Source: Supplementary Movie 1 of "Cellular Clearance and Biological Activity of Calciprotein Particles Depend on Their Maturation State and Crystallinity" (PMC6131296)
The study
Calciprotein particles (CPP) are complexes of calcium phosphate with plasma proteins such as fetuin-A. They form as small, round, amorphous primary CPP and ripen into larger, more crystalline secondary CPP. The authors inject fluorescent CPP into mice to follow how they leave the blood, and test CPP uptake and inflammatory effects in cultured cells.

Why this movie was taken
It follows primary CPP in the liver of a living, anaesthetised mouse by intravital two-photon microscopy; Supplementary Movie 2 is the counterpart with secondary CPP. The particle type comes from the caption, as the frames carry no label for it. Hoechst 33258 marks nuclei (blue) and TMRE, a mitochondrial membrane potential dye, shows liver morphology (red). CPP made with Alexa-488 fetuin-A (160 µg protein) were injected into the tail vein at time zero and should appear green. Kupffer cells (liver macrophages), sinusoids and sinusoidal endothelial cells have no separate marker here. Single panel; printed clock 0.0 to 42.9 min, about 7 s per frame if evenly spaced. Scale bar 50 µm.

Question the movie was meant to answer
Where in the liver does the green particle signal appear after injection, when, and how does it change over time?

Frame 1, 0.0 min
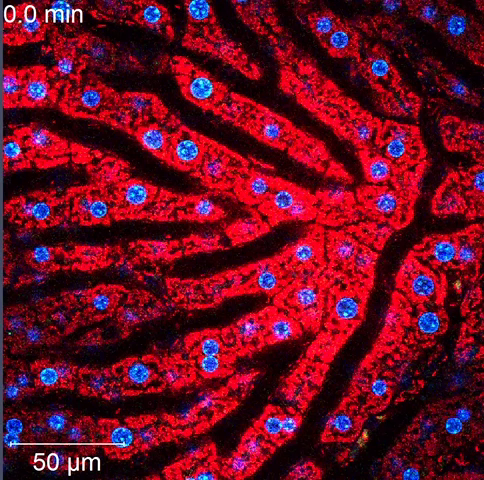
Hepatocytes here form plates one or two cells thick, separated by sinusoids, the narrow capillaries that carry blood through the lobule. Their mitochondria are polarised, since TMRE fills the cytoplasm in a granular pattern. Hoechst marks their large round nuclei, some of them close pairs that suggest binucleate cells, which are common in mouse liver. The sinusoids are the unlabelled channels between plates, several of them converging toward a branching channel about 10 µm wide. Flow direction cannot be read from this frame.

In liver generally, sinusoids are lined by fenestrated endothelial cells with strong scavenger receptors, and Kupffer cells sit in the lumen, exposed to passing blood. Both can strip particles from plasma, while fenestrae could let very small particles reach hepatocytes. The experiment asks which of these routes primary CPP take, and how fast, although without cell markers the position and shape of the signal will have to stand in for identity.

At time zero the tissue is in its baseline state: the lumens are dark, with no clear fetuin-A signal in blood or along the walls. A few small spots beside sinusoids at one edge of the field already emit in the particle channel as well as TMRE's, so they are probably autofluorescence, such as lipofuscin, and should not be counted later as uptake.

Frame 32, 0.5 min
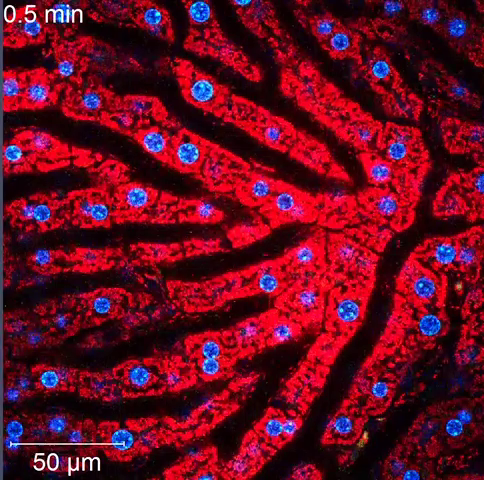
The liver still shows no clear particle arrival half a minute in. The sinusoid lumens remain dark, and no fetuin-A signal outlines their walls or collects in spots where Kupffer cells or endothelium might be capturing CPP. The few faint specks in the lumens are no stronger than noise.

In mice, blood circulates in several seconds, so an injected bolus would normally be expected in the liver within this interval. Probably the injection was still under way, the clock started slightly before it, or labelled CPP in the plasma are still too dilute to detect. The clock advances only about a second per frame here, so a bright, sustained wave of particles would be hard to miss.

Hepatocytes keep their granular TMRE signal, so their mitochondria remain polarised, and the sinusoids stay open. The dual-channel spots beside the sinusoids are neither growing nor multiplying, which supports reading them as pre-existing autofluorescence.

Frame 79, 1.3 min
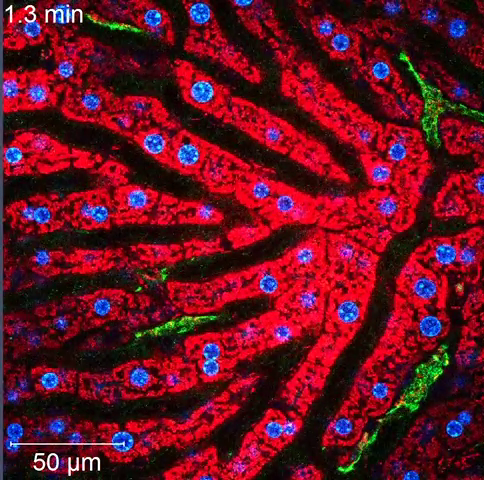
Primary CPP have reached the liver, and a few resident cells are already concentrating them from the blood. From about 0.6 min the sinusoid lumens carry a faint haze of fetuin-A signal, which levels off by about 0.8 min. Elongated or branched cells lying in or along the sinusoids begin to light up with it, reach well over half of their present signal by 1.0 min, and gain less afterwards. They stay in place while brightening, so these are fixed cells loading particles rather than labelled cells arriving.

Their identity is open. One forms a thin strip along a single sinusoid wall and another coats a three-way branch with a fine mesh, as endothelium might. Kupffer cells are also elongated and lie inside the endothelium (PMC9525399), so shape does not decide. The authors' later report assigns primary CPP clearance to sinusoidal endothelial cells (PMC8116800), which makes endothelium the better-supported reading, although such cells line every sinusoid and most walls here show only weak, patchy signal. The mesh could be particles bound at the surface, in early endosomes, or both. Hepatocytes show no clear uptake.

One pre-existing autofluorescent spot lies against the long process of a capturing cell beside the plate and should still not be counted as uptake.

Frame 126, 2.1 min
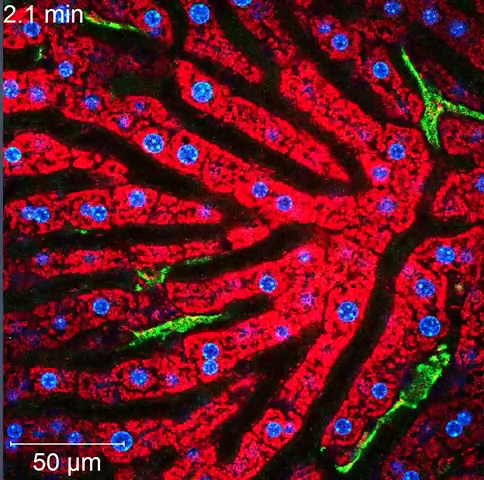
The same fixed cells go on loading primary CPP, at perhaps a fifth to a third of the initial rate, with few new cells joining. The three-armed cell at the sinusoid branch gains roughly a quarter, the elongated cell inside a sinusoid fills in its mesh, and the small cell nearly doubles, though small focus shifts add some wobble.

The luminal haze meanwhile stays at the level it reached by 0.8 min, so the slowdown is not matched by any visible emptying of the blood. Capture sites on these cells may be saturating, or the haze may be mostly free fetuin-A, which these cells take up poorly, while the particles themselves are running out. The movie cannot separate these.

A thin strip along the wall of the sinusoid beside the small capturing cell becomes clearer by 2.1 min, and small spots appear in two other sinusoids. These may be endothelial uptake or thin Kupffer cell processes; a slight focus shift could contribute. Most walls remain nearly unlabelled, and hepatocytes show no clear particle signal while keeping their TMRE, so early capture remains strongly cell-selective.

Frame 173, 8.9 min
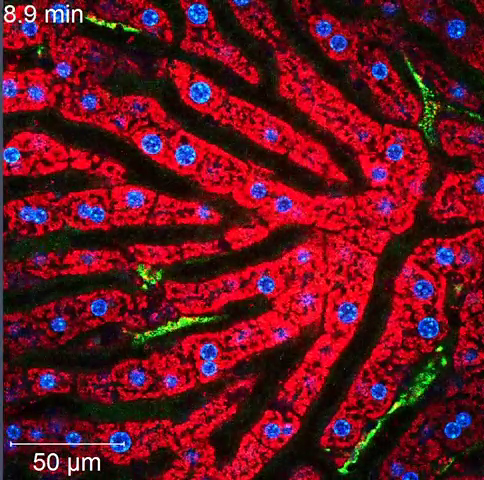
The capturing cells now appear to be packaging primary CPP into vesicles rather than loading much more. Their signal turns from a fairly continuous mesh into separate granules, most clearly in the three-armed cell at the sinusoid branch, which also loses about half of its mean brightness. The large cell beside the plate becomes patchier and dimmer in its body while its long process stays bright. Hepatocyte nuclei keep nearly the same pattern between 2.1 and 8.9 min, so a change of depth explains little of this. The pattern suggests internalisation and sorting into endosomes and then lysosomes, and weakens the surface-binding-only reading. Alexa-488 is largely pH-insensitive, so acidification alone should not explain the dimming; bleaching, degradation or loss of label could.

The small cell brightens instead, which argues against uniform bleaching. The cells stay anchored, and no strong new capturing cell joins them. The weak wall strip comes and goes, still bright near 8 min and faint by 8.9 min, so it gives no evidence of growing endothelial uptake. Luminal haze persists undiminished, suggesting that some CPP or free labelled fetuin-A still circulates. Hepatocytes keep their TMRE and show no clear particle uptake.

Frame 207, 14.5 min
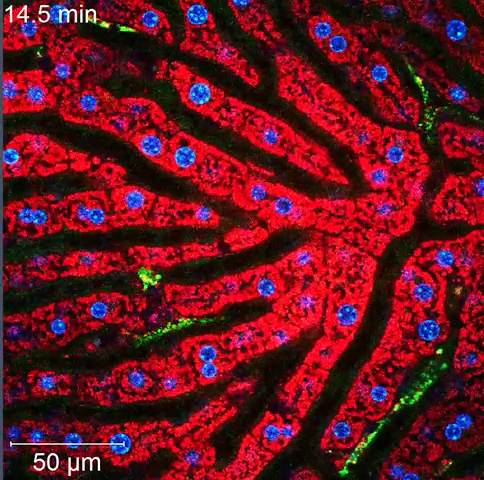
The capturing cells continue to sort their primary CPP cargo into discrete compartments, with no sign of a second wave of uptake. The elongated cell inside its sinusoid gradually changes from a nearly continuous band to a thinner row of granules. The three-armed cell at the branch is reduced to scattered puncta plus one dense clump in its upper arm, and the large cell's long process becomes beaded. A thin cell lying flat along one sinusoid wall also breaks from a continuous strip into a few bright segments. Hepatocyte nuclei stay closely matched through the interval, so most of this is probably real. It fits particles moving through endosomes toward lysosomes, although neither compartment is labelled.

The small cell behaves differently: its signal gathers into a more compact cluster of bright granules without much overall loss. Such differences argue against uniform bleaching, but the dimming elsewhere still does not establish degradation or release of CPP.

Hepatocytes keep polarised mitochondria and show no particle-like granules, but their cytoplasm now gives about one and a half times its baseline in the particle channel, finely grained and spread over the whole field. This could be mitochondrial autofluorescence, crosstalk from TMRE, or dispersed label, and is not evidence of particle uptake. Retained particles are still confined, in this plane, to the few cells that loaded first.

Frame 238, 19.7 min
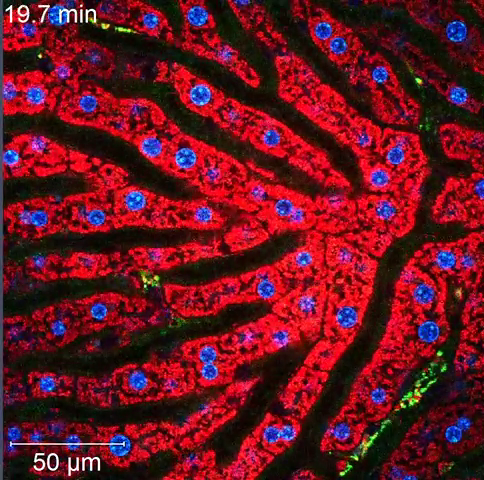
The capturing cells probably still hold their primary CPP; the apparent losses in this interval come mostly from the imaging plane moving through the tissue. The elongated cell in its sinusoid is as bright at 17 min as at 14.5, dims by 18.0 min, partly recovers at 18.9 min and is almost gone at 19.7 min, too reversible for degradation or release. The three-armed cell follows it, though a dense clump in its upper arm stays visible. Hepatocyte nuclei change in step, with one close pair reduced to a single nucleus and others coming into view. The thin cell lying along a sinusoid wall hardly changes, and keeps its separate bright segments, so cargo packaging remains likely there.

The large cell beside the plate instead shows a brighter body with coarse granules around unlabelled gaps, some overlapping signal in TMRE's channel. CPP-loaded endosomes or lysosomes alongside mitochondria or autofluorescent material could produce this, but a newly sampled depth may simply reveal existing vesicles.

No strong new capturing cell appears, and luminal haze persists. Hepatocytes keep their TMRE and gain no granules, although their fine-grained signal in the particle channel has crept up to about twice baseline, of uncertain origin.

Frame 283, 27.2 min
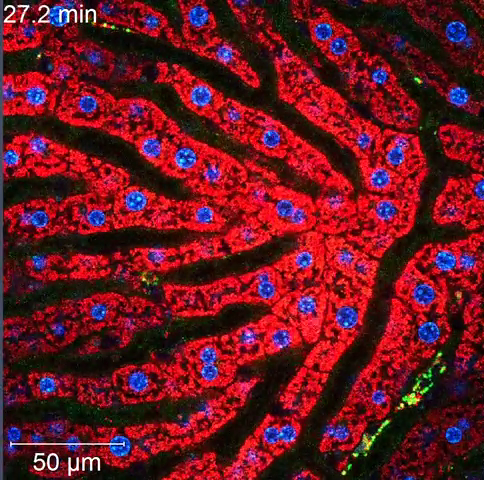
The anchored capturing cells still hold primary CPP, and some are gathering it into fewer, coarser compartments. The clearest is the thin cell lying along a sinusoid wall: its once continuous strip is now a short row of separate round beads, and this happens gradually over many minutes rather than in a jump. Endosomes fusing with one another or with lysosomes would produce this.

The large cell beside the plate may be doing the same. From about 24.7 min its mesh breaks into brighter clumps separated by gaps, with more overlap in TMRE's channel, while its outline and position hold. The overlap could be mitochondria or autofluorescent lysosomal material lying close by, so it does not show CPP inside mitochondria.

The small cell's granule cluster weakens, mostly late, and most of the three-armed cell's puncta disappear, though a dense clump in its upper arm remains. Part of this is again a depth change: by 27.2 min a second nucleus appears beside a previously single one in a nearby hepatocyte, and other nuclei sharpen. These losses therefore cannot be read as degradation or release.

Luminal haze persists, and no new strong capturing cell appears. Hepatocytes keep their TMRE and gain no granules, but their fine-grained signal in the particle channel keeps climbing, to about two and a half times baseline. It follows the TMRE pattern increasingly closely, so mitochondrial autofluorescence or dye crosstalk is likelier than whole particles.

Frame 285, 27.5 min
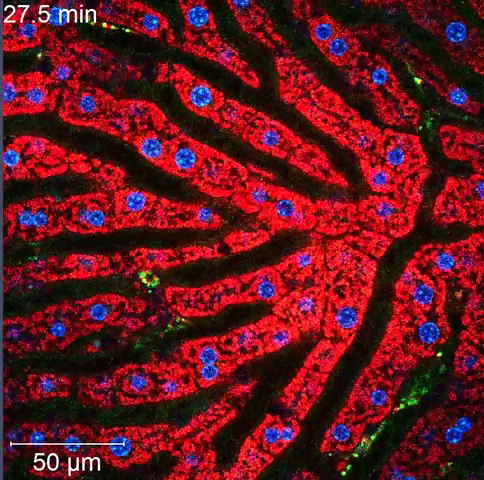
The capturing cells were still holding primary CPP that had seemed to be lost; the plane has now shifted to a depth that shows them again. Between 27.4 and 27.5 min the small cell regains its ring-like cluster of granules, fetuin-A signal returns at the sinusoid branch where the three-armed cell sat, and a faint patch reappears in the sinusoid next to the small cell, probably the elongated cell. Hepatocyte nuclei switch at the same moment, with pairs resolving in some cells and shrinking to one nucleus in others. No uptake or trafficking would change so many cells together within seconds, so the gains are not a new wave of capture.

The large cell's bright clumps give way to a dimmer, diffuse mesh in the same step, so my suggestion that its cargo was fusing into coarser compartments now looks unsafe: different depths of this cell simply look different. Hepatocytes keep their TMRE and show no clear particle uptake.

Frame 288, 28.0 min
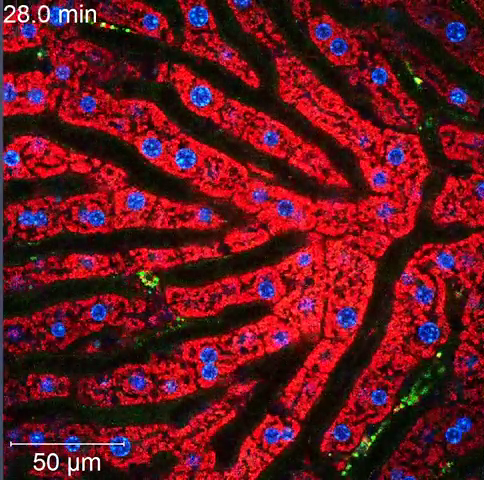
The capturing cells still hold their primary CPP, and nothing new is being taken up. The faint patch I tentatively assigned to the elongated cell proves to be that cell: at 27.7 min a full row of fetuin-A granules reappears along its sinusoid, persists at 27.9 min, then nearly vanishes by 28.0 min. The three-armed cell's arms at the sinusoid branch return and fade in step, while the large cell beside the plate turns hazy and then granular again. Nearby hepatocyte nuclei switch too, so the tissue is moving through the focal plane, probably with breathing or drift.

The elongated cell's cargo is in separate granules even when well sampled, unlike the more continuous early mesh. That modestly revives the idea of packaging into endosomes or lysosomes, though matched depth is not assured. Hepatocytes keep their TMRE and show no clear particle uptake.

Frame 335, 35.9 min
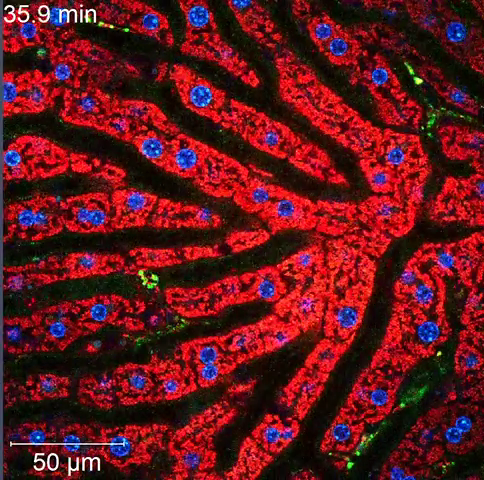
The capturing cells keep their primary CPP for another eight minutes, with no further capture evident. Two cells are the best witnesses. The small cell stays anchored and holds its ring of separate granules almost unchanged while neighbouring hepatocyte nuclei stay broadly matched. The thin cell along a sinusoid wall keeps its row of beads at constant brightness. That favours cargo stored in vesicles, probably late endosomes or lysosomes, over particles being rapidly released or destroyed, and it argues against strong continuing bleaching.

The three-armed cell at the sinusoid branch comes and goes, and shows its arms best from about 35 min. It loaded in the first wave, the elongated cell's sparse granules return with it, the large cell turns hazy as it does so, and some nearby nuclei shrink or fade. This is therefore probably a depth change revealing stored CPP rather than fresh uptake.

Faint luminal haze persists, suggesting some labelled fetuin-A still circulates. Hepatocytes retain TMRE, so their mitochondria remain polarised, and they accumulate no distinct particle-like granules. Their fine-grained signal in the particle channel still rises, to about three times baseline, across the field and no more beside the capturing cells than elsewhere, so local hand-over from those cells is an unlikely source.

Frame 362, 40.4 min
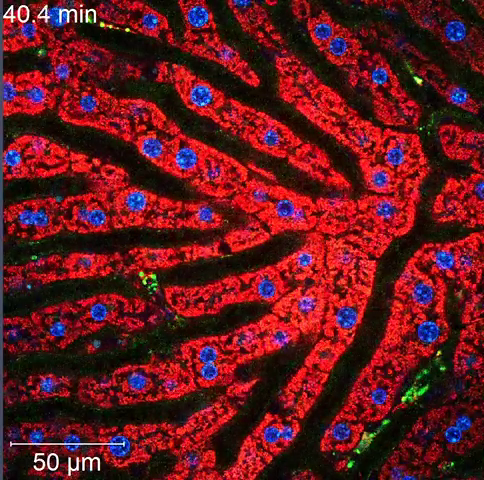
The liver's capturing cells still store primary CPP 40 min after injection, with no sign that granules are being passed to their neighbours. The large cell beside the plate goes from hazy to coarsely granular from about 38 min, its fetuin-A signal ending in bright clumps around unlabelled gaps. It showed similar clumps before 27.2 min, so this is probably a vesicle-rich depth coming back into view rather than new fusion or uptake.

The three-armed cell at the sinusoid branch and the elongated cell fade over the same minutes, while hepatocyte nuclei appear beside others or dim. That again fits a slow depth change, not release. The small cell's ring loosens into a cluster but its granules stay separate, consistent with endosomal or lysosomal storage.

Hepatocytes keep their TMRE and gain no granules. Their particle-channel signal goes on rising, to more than three times baseline, strongest in one group of cells where the plates meet, and its fine grain follows TMRE. Mitochondrial autofluorescence or crosstalk would look like this; dispersed label from degraded cargo cannot be excluded. The narrow dark seams between hepatocytes, probably cell borders and bile canaliculi, stay free of it, so nothing here suggests onward transfer toward bile.

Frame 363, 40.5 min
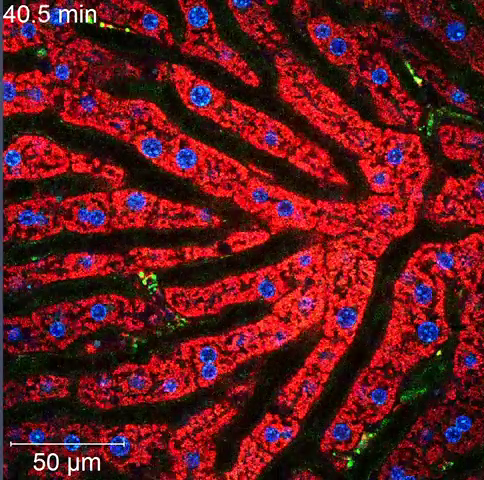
The capturing cells have neither gained nor lost primary CPP here; within seconds the tissue has shifted depth, bringing some of their stored cargo into view and hiding the rest. The three-armed cell at the sinusoid branch shows its arms again, and faint granules return where the elongated cell lies, while the large cell beside the plate drops from bright clumps to a dim haze along much of its body. Hepatocyte nuclei switch in the same step, one sharpening beside its neighbour in the central plate as others shrink or fade.

The same opposite pairing occurred at 27.5 min, which strengthens the view that the fading up to 40.4 min was not release and that the large cell's coarse clumps belong to one depth rather than to progressive fusion. The small cell's cluster stays separate and bright across the shift, consistent with vesicular storage. Hepatocytes keep their TMRE and show no clear particle uptake.

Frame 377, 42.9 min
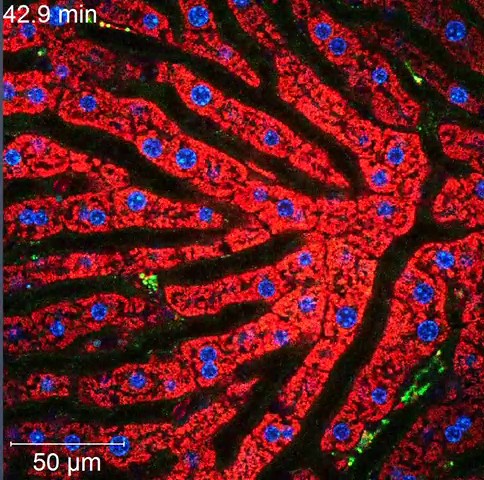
The capturing cells still hold primary CPP at the end of the recording, nearly 43 min after injection, and again the apparent gains and losses come from depth. The large cell beside the plate brightens gradually from a haze to a coarse fetuin-A mesh, mostly after about 41.7 min. Over the same period the three-armed cell at the sinusoid branch, apart from a dense clump in its upper arm, and the granules of the elongated cell fade almost away. Several hepatocyte nuclei sharpen or enlarge as this happens, so a slow return to the earlier plane explains it better than particles passing between cells.

The small cell keeps its compact cluster of separate granules and the thin wall-lining cell its row of beads, the best evidence here for storage in vesicles, probably endosomes or lysosomes. Hepatocytes retain TMRE and show no particle granules, but their fine-grained particle-channel signal ends at about three and a half times baseline, cause unknown.

Overall, a few fixed sinusoidal cells took up most of their visible primary CPP within about two minutes and retained at least part of it. Without markers this movie cannot name them; the authors' later report assigns primary CPP clearance to sinusoidal endothelial cells (PMC8116800). Degradation of cargo cannot be measured.

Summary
In this liver, cells lying in or along the sinusoids strip primary CPP from blood that flows between plates of hepatocytes. At 0.0 min the lumens are dark, and no clear CPP arrive by 0.5 min. From about 0.6 min a faint fetuin-A haze enters the sinusoids and levels off by 0.8 min. A few fixed, elongated or branched cells load with it, reaching roughly half to three-quarters of their 2.1 min signal by 1.0 min and then slowing. Their continuous mesh gives way to separate granules, clearest after about 6 min. The cells dim unequally while nuclei stay closely matched between 2.1 and 8.9 min, so that change is probably real and suggests packaging into endosomes or lysosomes. A thin cell along one sinusoid wall shows it best: its strip becomes a row of beads by about 27 min, which then hold steady.

Many later gains and losses, such as those at 27.5 and 40.5 min, are depth shifts. Granules remain at 42.9 min. Hepatocytes keep polarised mitochondria and gain no particle-like granules, but a fine-grained signal in the particle channel grows across them.

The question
The movie answers this partly. Primary CPP appear in or along sinusoids, concentrated in a few stationary cells. Frames from 0.6 to 1.3 min show their arrival and rapid capture; 2.1 min shows the loaded cells. By 27.2, 35.9 and 42.9 min the remaining signal is mostly granular, with no strong second wave of capture.

The movie does not show which cells these are. The authors' later report assigns primary CPP clearance to sinusoidal endothelial cells and secondary CPP to Kupffer cells (PMC8116800). The thin wall-hugging forms fit endothelium, but Kupffer cells are elongated too (PMC9525399), and in the secondary CPP movie cells of similar shape also load within the first minute, so shape and timing alone do not identify them. Depth shifts and possible bleaching prevent measurement of clearance, and degradation cannot be separated from release.

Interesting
Capture is strikingly uneven: neighbouring stretches of sinusoid see the same blood, yet most walls stay nearly unlabelled. That is unexpected if endothelium, which lines every sinusoid, does the work. It could reflect cell type, receptor level or lobular position. I am confident of the pattern, but not of its cause. Labelling F4/80 and endothelial markers, then repeating with scavenger-receptor blockade or macrophage depletion, would test it.

The luminal haze does not decline to 42.9 min despite early capture. It could be free fetuin-A, CPP that escape uptake, or out-of-focus light. I am confident of the haze and unsure of its source. Timed plasma samples, fractionated by size, and an injection of labelled fetuin-A alone would distinguish these.

Hepatocyte signal in the particle channel rises about three and a half fold between 2.1 and 42.9 min, increasingly following TMRE and no stronger beside the capturing cells. In the secondary CPP movie it rises much less and does not follow TMRE. Mitochondrial autofluorescence, TMRE crosstalk or dispersed label could explain it; I am confident of the rise, and my confidence in any cause is low. An uninjected liver imaged for the same time, with and without TMRE, and spectral separation would help.

